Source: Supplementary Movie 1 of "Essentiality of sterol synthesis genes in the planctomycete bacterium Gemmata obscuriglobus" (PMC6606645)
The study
G. obscuriglobus, a bacterium that divides by budding, is one of the few bacteria that make sterols (lanosterol and parkeol). The authors interfere with sterol synthesis, by interrupting genes or with chemical inhibitors, and examine the cells by growth assays, sterol measurement, electron microscopy and time-lapse microscopy.

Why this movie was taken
It follows living cells under the chemical treatment. Cells were grown for 4 days in liquid medium with 100 µg/mL terbinafine, an antifungal compound used here to target squalene monooxygenase, an early enzyme of sterol synthesis. They were then washed and placed on an agarose pad that also contained 100 µg/mL terbinafine. One field, a single panel, phase contrast, 100× objective; no fluorescent marker, so grey levels reflect optical phase only. One frame every 30 min for about 14 h; 28 frames, no printed clock. The white scale bar has no printed value; it is probably 5 µm, the value given for the companion movie.

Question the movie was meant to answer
How do the appearance and division of individual cells behave over time in the presence of terbinafine?

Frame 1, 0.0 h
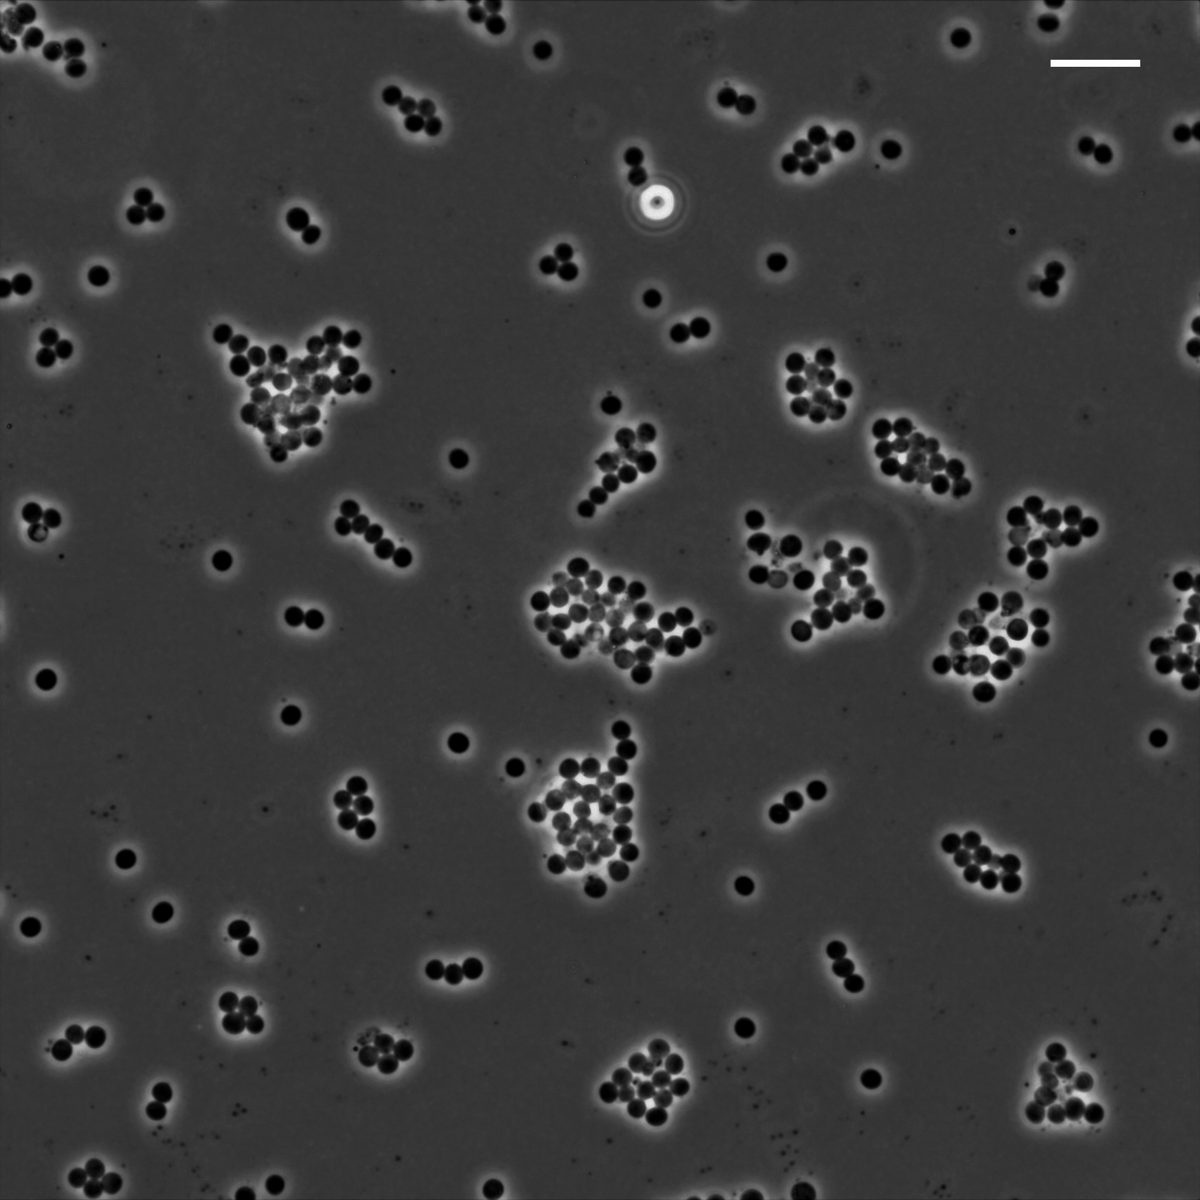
These are cells of *Gemmata obscuriglobus*, a spherical planctomycete that divides by budding: a daughter swells from one site on the mother, receives a nucleoid and separates. Other work shows that its inner membrane folds deeply into the cytoplasm (PMC3660258), so each cell carries far more membrane than its outline suggests. Some of its lipid is sterol. Squalene monooxygenase oxidises squalene, and a cyclase folds the product into lanosterol or parkeol (PMC4919349). Terbinafine should block the first step, depleting sterol and perhaps letting squalene build up. The movie asks whether such cells keep their integrity and can still bud.

After four days in the drug, most cells are still round, smooth and phase-dense, so much of the population has kept its contents and is probably intact. Cells sit singly, in pairs or in clumps; a few unequal pairs could be mother and bud, but one frame cannot separate budding from adhesion. Some cells are already abnormal: one member of a trio at the left edge holds a broad pale region inside its outline, and a few cells in clusters are mottled, with small granules beside them. These could be internal inclusions, leakage or early lysis. Paleness deep inside clumps is weaker evidence, because merging phase halos also lighten crowded cells. Without an untreated field, none of this can yet be assigned to terbinafine.

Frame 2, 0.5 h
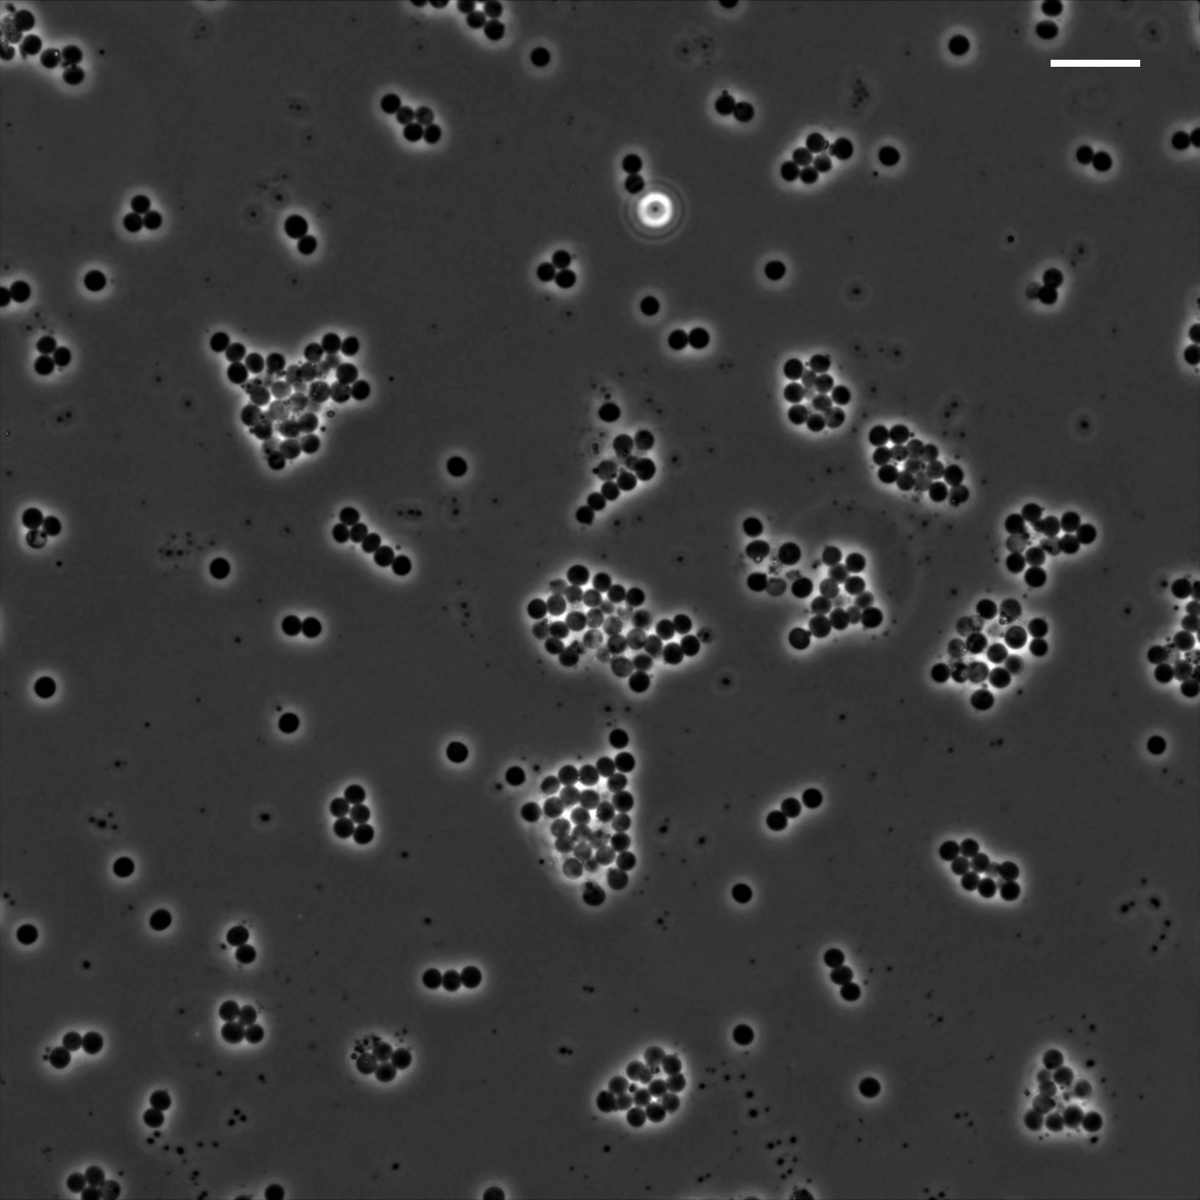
Small refractile bodies begin to form in or against a few cells, while most cells hold steady. In the loose cluster, a dark dot under one cell now has a bright point; the tip cell of the elongated group also gains a bright point, and one cell of the pair beside the upper-right cluster gains a sharp dark dot within its outline. A small body that retards light more than the cytoplasm looks dark, and can flip to bright as it thickens, so these may be stages of one growing inclusion. Lipid, perhaps squalene that can no longer be oxidised, is a plausible filling, but grey levels cannot identify it. At the lower edge of the compact ten-cell group, one cell also looks paler and more mottled with its outline kept, so its contents may be leaking or reorganising.

Many more dark granules are visible outside the cells, far from them as well as close by. They appear over the whole field in one step, which suggests focus or settling, and drug coming out of solution is another possibility, so their number does not measure lysis. Single cells and pairs stay dense, and I see no clear new bud; half an hour is short for a bacterium whose bud takes about 12 h from initiation to separation (PMC2656463).

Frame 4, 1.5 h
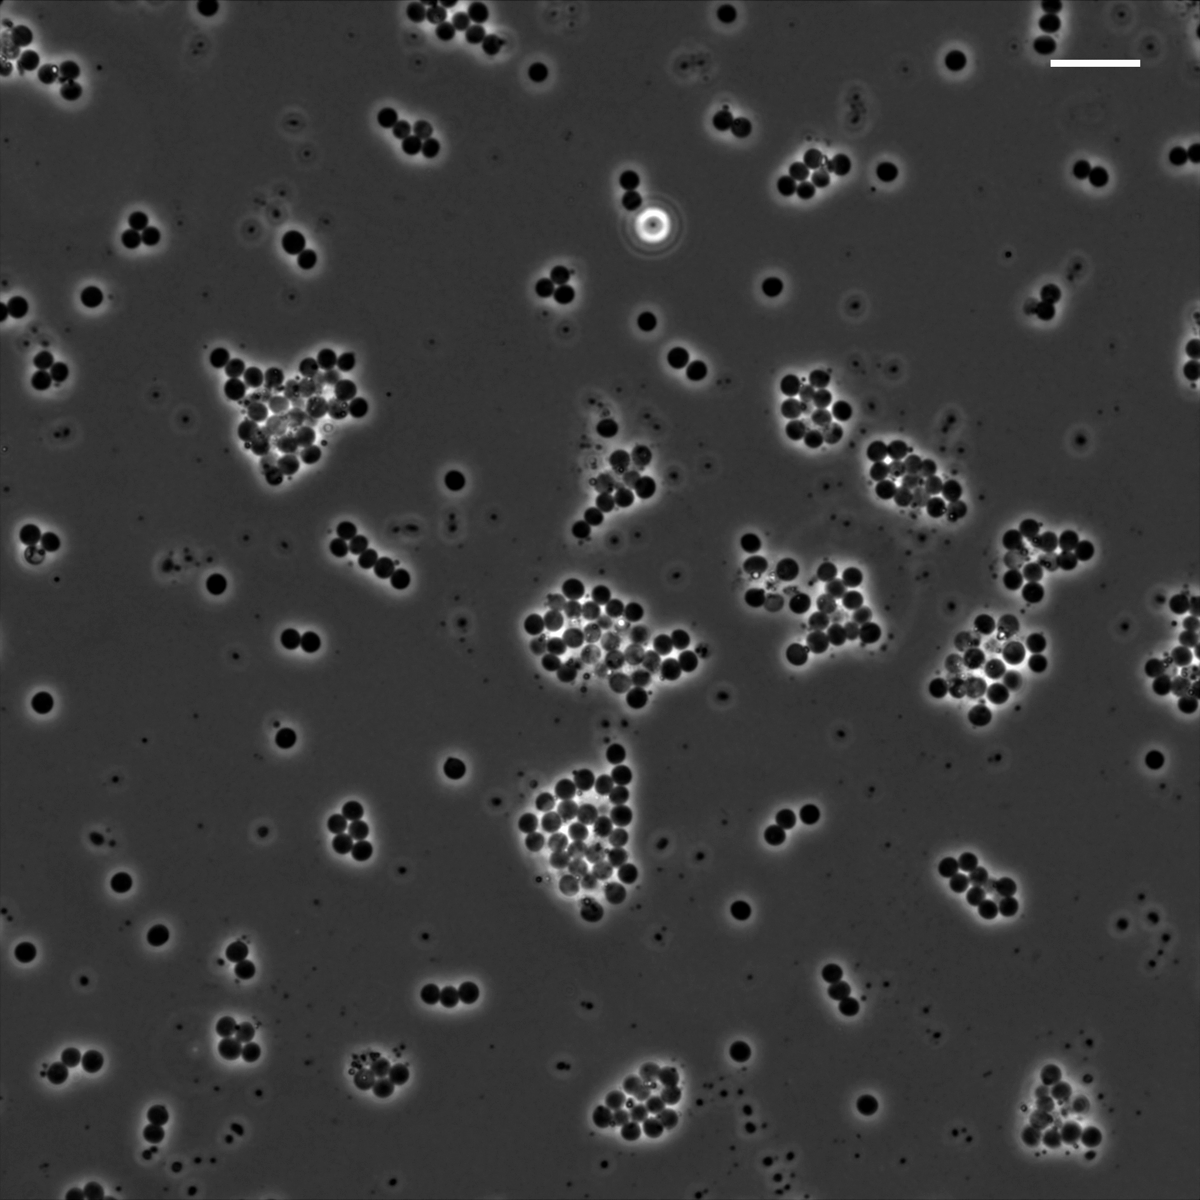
Bright inclusions are developing in a few cells, ahead of any general loss of contents. The point under one cell of the loose cluster persists and is now a small ringed bright body. The dark dot inside one cell of the pair beside the upper-right cluster has become a ring with a paler centre, while that cell stays round and dense. Bright bodies also appear in the large right-hand cluster. Each stays in one place as it changes, which favours growth of a refractile body, possibly lipid, over passing debris. Elsewhere, in the small group that ends in a short chain, the outermost cell beside the solitary neighbour has become distinctly mottled within an unchanged outline, suggesting slow leakage or internal reorganisation rather than bursting. Sterol depletion or squalene build-up under terbinafine could cause either change, but ageing or the move to the pad could too.

Most single cells and pairs stay dense, and no new bud is clear. One isolated cell has joined the edge of the large lower central cluster, and one pair has pivoted; neither needs division. A tiny body now touches one single cell, but it could be a granule. Many granules now show rings, from focus or from their own growth.

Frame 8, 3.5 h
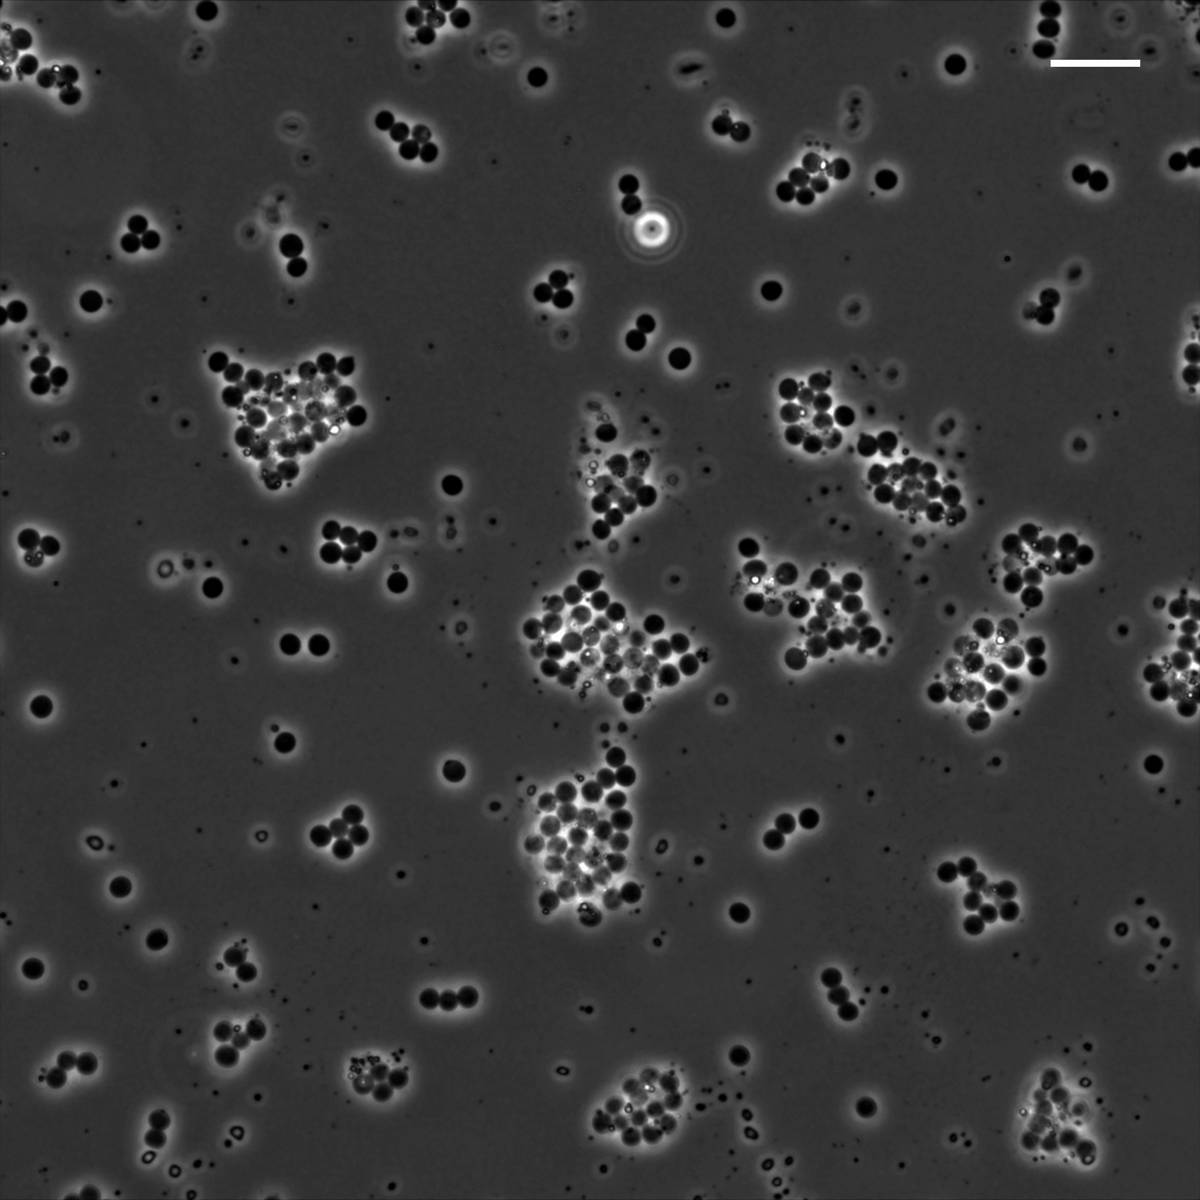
Inclusions brighten while the dense cells regroup without multiplying. In one cell of the pair beside the upper-right cluster, the dark dot turned bright by 2 h and now outshines the background, yet the cell keeps its size and density, so an inclusion does not mean immediate lysis. The body in the loose cluster becomes intensely bright, and a second cell there gains a faint spot. In the left-edge trio, the pale region of the damaged cell gives way to two small round bodies. Coalescing lipid is a plausible reading; squalene is only a guess.

A six-cell chain folds into five cells and releases one, a three-cell group closes and reopens, and one cell leaves its partner to join a neighbouring single cell. Cell numbers are conserved in these groups, so many contacts are loose adhesions rather than mother-bud attachments. Fluid drift may move the cells, but *Gemmata* mother cells are known to carry flagella and swim (PMC2656463). One similar-sized pair also parts, but without prior bud growth I cannot call this division.

In the small triangular group near the lower edge, several formerly dense cells turn pale and mottled but keep their outlines, consistent with gradual loss or internal condensation of cytoplasm.

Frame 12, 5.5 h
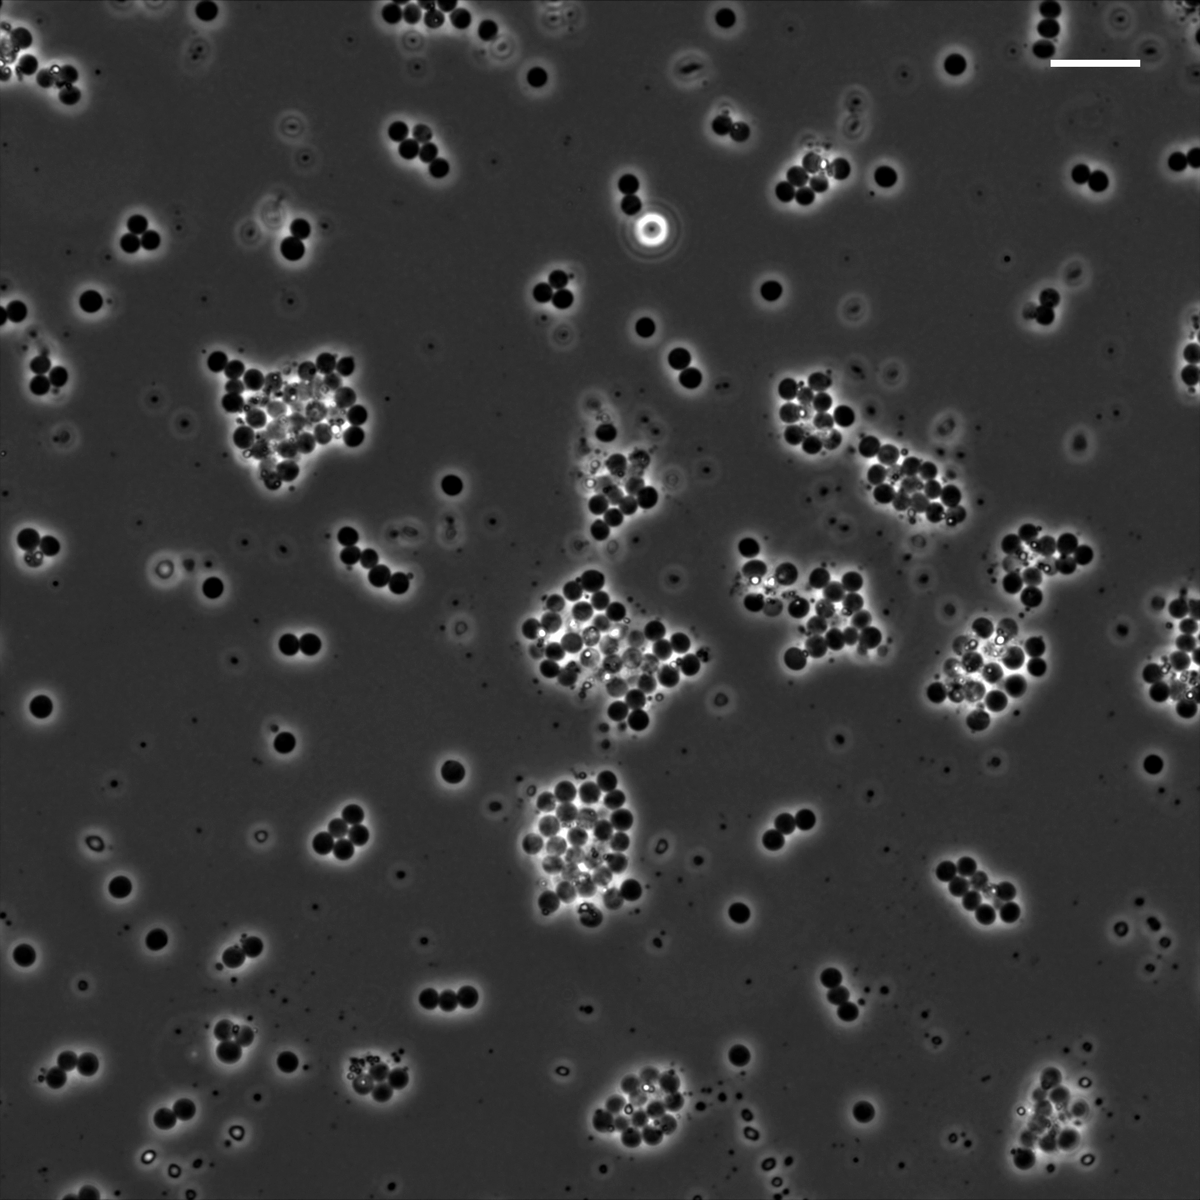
Dense cells keep changing partners without budding, and those I can follow conserve their number. Two cells leave the tip of the lower central cluster in turn and reappear on the cluster above. The six-cell set of a five-cell clump plus a neighbour becomes a five-cell chain while the large triangular cluster gains one edge cell, probably the missing member. A three-cell set exchanges partners, and a four-cell group releases one. The central-left pair that parted is touching again, so that was not a completed division. On the small triangular cluster, one dark cell travels from the right corner along the base to the left corner while its pale neighbours stay put.

These moves go in different directions while nearby singles and many granules stay still. That weakens my earlier explanation of fluid drift; swimming or diffusion in a thin liquid film, with loose adhesion, fits better. Mottled cells may be inactive or simply stuck.

Inclusions continue to grow. Bright bodies strengthen in the right-hand and central clusters, and the one inside the pair beside the upper-right cluster brightens within a stable cell. No daughter visibly grows on any isolated cell over 5.5 h, consistent with stalled or slow budding, but an untreated field is needed to blame terbinafine.

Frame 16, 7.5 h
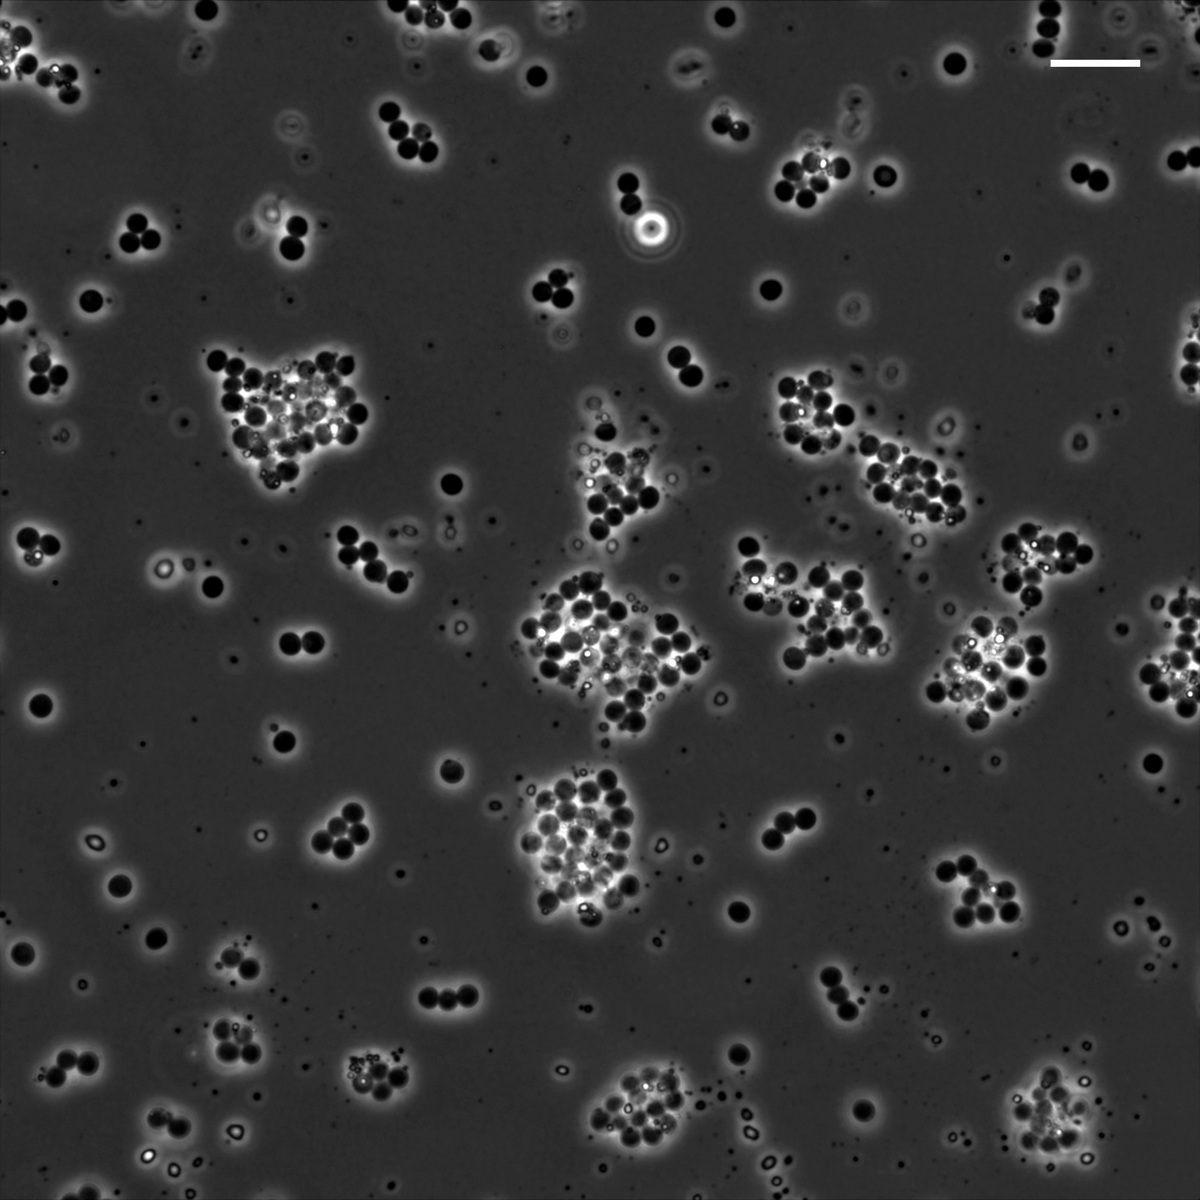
Inclusions keep growing in several cells, and changes now reach cells outside the clusters. The body inside one cell of the pair beside the upper-right cluster brightens further, one of the two bodies in the left-edge trio becomes brilliant, and a new bright body appears in the small triangular cluster. Near the lower left, one member of a dense pair turns patchy at unchanged outline, more like slow leakage or reorganisation than bursting.

The isolated cell beside the upper-right cluster shows something different: a round, even, grey centre appears within its dark rim by 7 h. No neighbour's halo explains it, and other isolated cells stay dark. It could be a large inclusion, lost contents, or a bud lying directly above or below the mother. A similar pale patch appears in one cell of the central-left pair, and a cell in the neighbouring five-cell chain bulges to one side, so early budding deserves equal weight.

Other dense cells still exchange contacts. In the upper five-cell group, an end cell reappears at the opposite end, and a solitary cell joins a damaged three-cell group, making four. The lower-right ten-cell group opens, and the dark traveller on the small triangular cluster settles on its left flank. No distinct bud stands clear of a mother yet.

